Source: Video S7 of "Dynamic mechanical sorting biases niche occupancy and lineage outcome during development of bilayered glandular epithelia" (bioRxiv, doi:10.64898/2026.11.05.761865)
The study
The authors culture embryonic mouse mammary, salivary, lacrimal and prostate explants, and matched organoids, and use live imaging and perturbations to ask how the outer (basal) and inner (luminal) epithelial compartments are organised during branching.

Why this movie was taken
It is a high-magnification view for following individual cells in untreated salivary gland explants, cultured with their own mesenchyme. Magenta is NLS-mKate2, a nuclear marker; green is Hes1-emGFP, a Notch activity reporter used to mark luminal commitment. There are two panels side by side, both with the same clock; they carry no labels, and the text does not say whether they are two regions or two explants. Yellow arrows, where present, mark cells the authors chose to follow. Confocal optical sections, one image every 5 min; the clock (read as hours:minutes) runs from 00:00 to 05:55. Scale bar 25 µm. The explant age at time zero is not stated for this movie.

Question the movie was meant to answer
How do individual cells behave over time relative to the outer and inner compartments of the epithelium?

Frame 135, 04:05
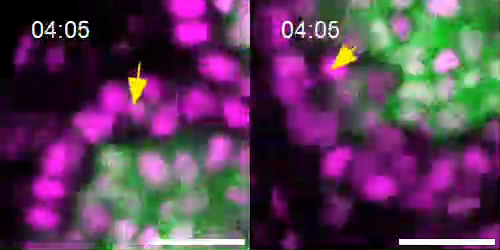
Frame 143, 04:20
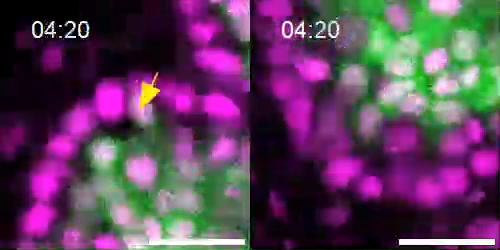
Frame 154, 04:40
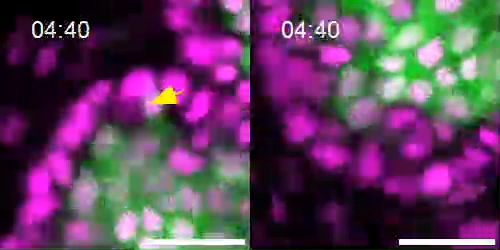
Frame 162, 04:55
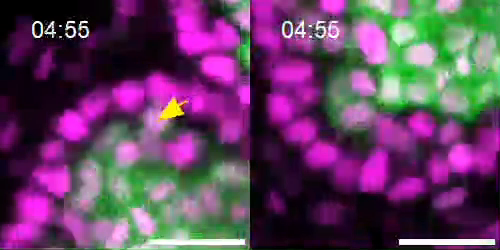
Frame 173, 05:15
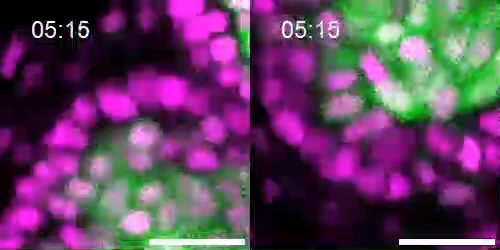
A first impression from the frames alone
Basal neighbours cover a Hes1-positive cell before it makes its own larger inward move. The cell is wedged among basal nuclei at 04:05-04:20 with a reporter well above theirs. By 04:40 a low-Hes1 basal nucleus has moved about 8 µm to cover its outer side while the marked cell moves only 2-3 µm. Its inward move, and later rounding (by 05:05), follow. This order suggests expulsion or sealing by neighbours, rather than only autonomous retreat. Passive gap filling after a failed matrix contact, or focus drift, would look similar.

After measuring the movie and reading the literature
Stray inner cell is overlapped, then returns inward
In one cell of one growing salivary gland bud, outer-layer nuclei overlapped a stray inner-type cell before its last move back inward, but part of its return came earlier, so the movie does not show that the neighbours pushed it out.

What cannot be tested comes first. Membranes, myosin, basement-membrane contact and depth are not visible, so expulsion, the proposed cause, is untested. The claim rests on one cell: 1 of 1 explant return that could be followed, and 0 of 1 in the organoid.

During salivary bud growth, cells with high Hes1 reporter normally lie inside, yet some visit the outer layer and return. The first reader saw outer neighbours cover one such cell before it moved in. Panel 1 of S7 is a crop of Video S5, which has no arrows, so I tracked the cell there.

At 04:10 it is elongated and close to the outer margin, its reporter far above its neighbours. Its nucleus moves in, pauses until 04:45, and moves in again by 05:05. A low-Hes1 nucleus on the left travels about 9 um over 04:30-04:40 to overlap its outer side. Overlap before the last move is therefore seen.

That this last move is the cell's larger one depends on the reference. Corrected for whole-field drift, the steps are 2.5-3 and 6.5 um. Measured from the outer edge above the cell, they are 4.5 and 5.8 um, or about equal using a check. Thus a third to a half of the return precedes the left neighbour's move. Another low-Hes1 nucleus already lies outward at 04:20, in the same interval as the first step, so which led is unresolved. A reporter bridge to the inner mass is present by 04:20, so a pull fits as well as a push, although the cell was also brightening into the plane. Reporter reaching outward at 04:40-04:45 suggests incomplete cover, but the neighbour's own signal rises too, so spill is possible.

Neighbour identity is insecure: outer nuclei lie 8.5 um apart, similar to the distance in question, in one section of a stack with 2 um steps. No global focus jump was found, but local correlation dips at 04:00-04:10.

No independent repeat was found. A wedge in the same bud sat near the margin about 30 min without overlap, then faded. In S8 an organoid cell returned without an outer nucleus sliding over it, by eye.

The preprint reports the excursions, shows apparently this cell in Fig. 1I, and explains return by relative adhesion and contractility. Single-cell elimination by interface contractility is known in fly discs. What remains new is neighbour timing in one cell. Coordinated exchange is the likeliest account.

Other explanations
1. Expulsion or sealing by basal neighbours (12%). For: overlap by the left nucleus (04:35-04:45) precedes the last inward move (04:45-05:05), and another nucleus lies outside from 04:20. Against: a third to a half of the return, depending on reference, occurs by 04:20-04:30, before the left nucleus moves; bridge already present; 0 of 1 in the organoid. Not excluded: the nucleus that appears outside at 04:20 could have pushed the first step, since both fall in one 5-min interval.
2. Out-of-plane movement (28%). For: single section, Z step 2 um; local correlation at the bud tip 0.81-0.83 at 04:00-04:10 versus median 0.91; the cell brightens on entry; the upper-right nucleus jumps about 5 um; spacing 8.5 um. Against: whole-field correlation steady (0.936-0.965, median 0.946), and the late move is gradual over four intervals.
3. Nuclear movement inside a cell that keeps its outer contact (10%). For: outward GFP at 04:40-04:45. Against: spill from an overlapping cell could give it, and the signal is lower by 05:05 (38 at 24 px).
A dim enlarged patch left of the cell at 04:35-04:45 might be a dividing neighbour; not tested.

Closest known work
Nearest opened: the source preprint 10.64898/2026.11.05.761865 (same movie, cell class and return). Left over: only the neighbour timing in one cell.
PMC5282066, Bielmeier et al. 2016 (opened by keyword): single misspecified cells among differently fated neighbours are eliminated through contractility at the shared interface in Drosophila discs. Same: a lone cell of a different fate leaves. Differs: genetic misspecification, ends in apoptosis, interface tension studied.
PMC9917460 (not opened; abstract): interface surveillance in fly discs; elimination.
PMC12324399 (not opened; abstract): loss of basal space and reinsertion around mitosis in intestinal organoids, with neighbour reorganisation.
Salivary and mammary searches gave nothing with this timing; they match titles and abstracts only.

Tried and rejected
S7 arrow-masked segmentation is kept only as a second depth measure, because arrows hide part of the nucleus; S5 is primary. The flank-fitted border was dropped: its fit jumps from 79-80 to 60 px between 04:30 and 04:40. Whole-field drift correction does not remove local bud movement, so depth below the local edge is reported beside it. A global focus jump was tested and not found. Automated detection found only 2-5 nuclei per frame on the arch. A scan of green panels for more events gave no countable set. My earlier wording that the cell stayed wedged between neighbours was withdrawn, because spill from an overlapping nucleus is not excluded.

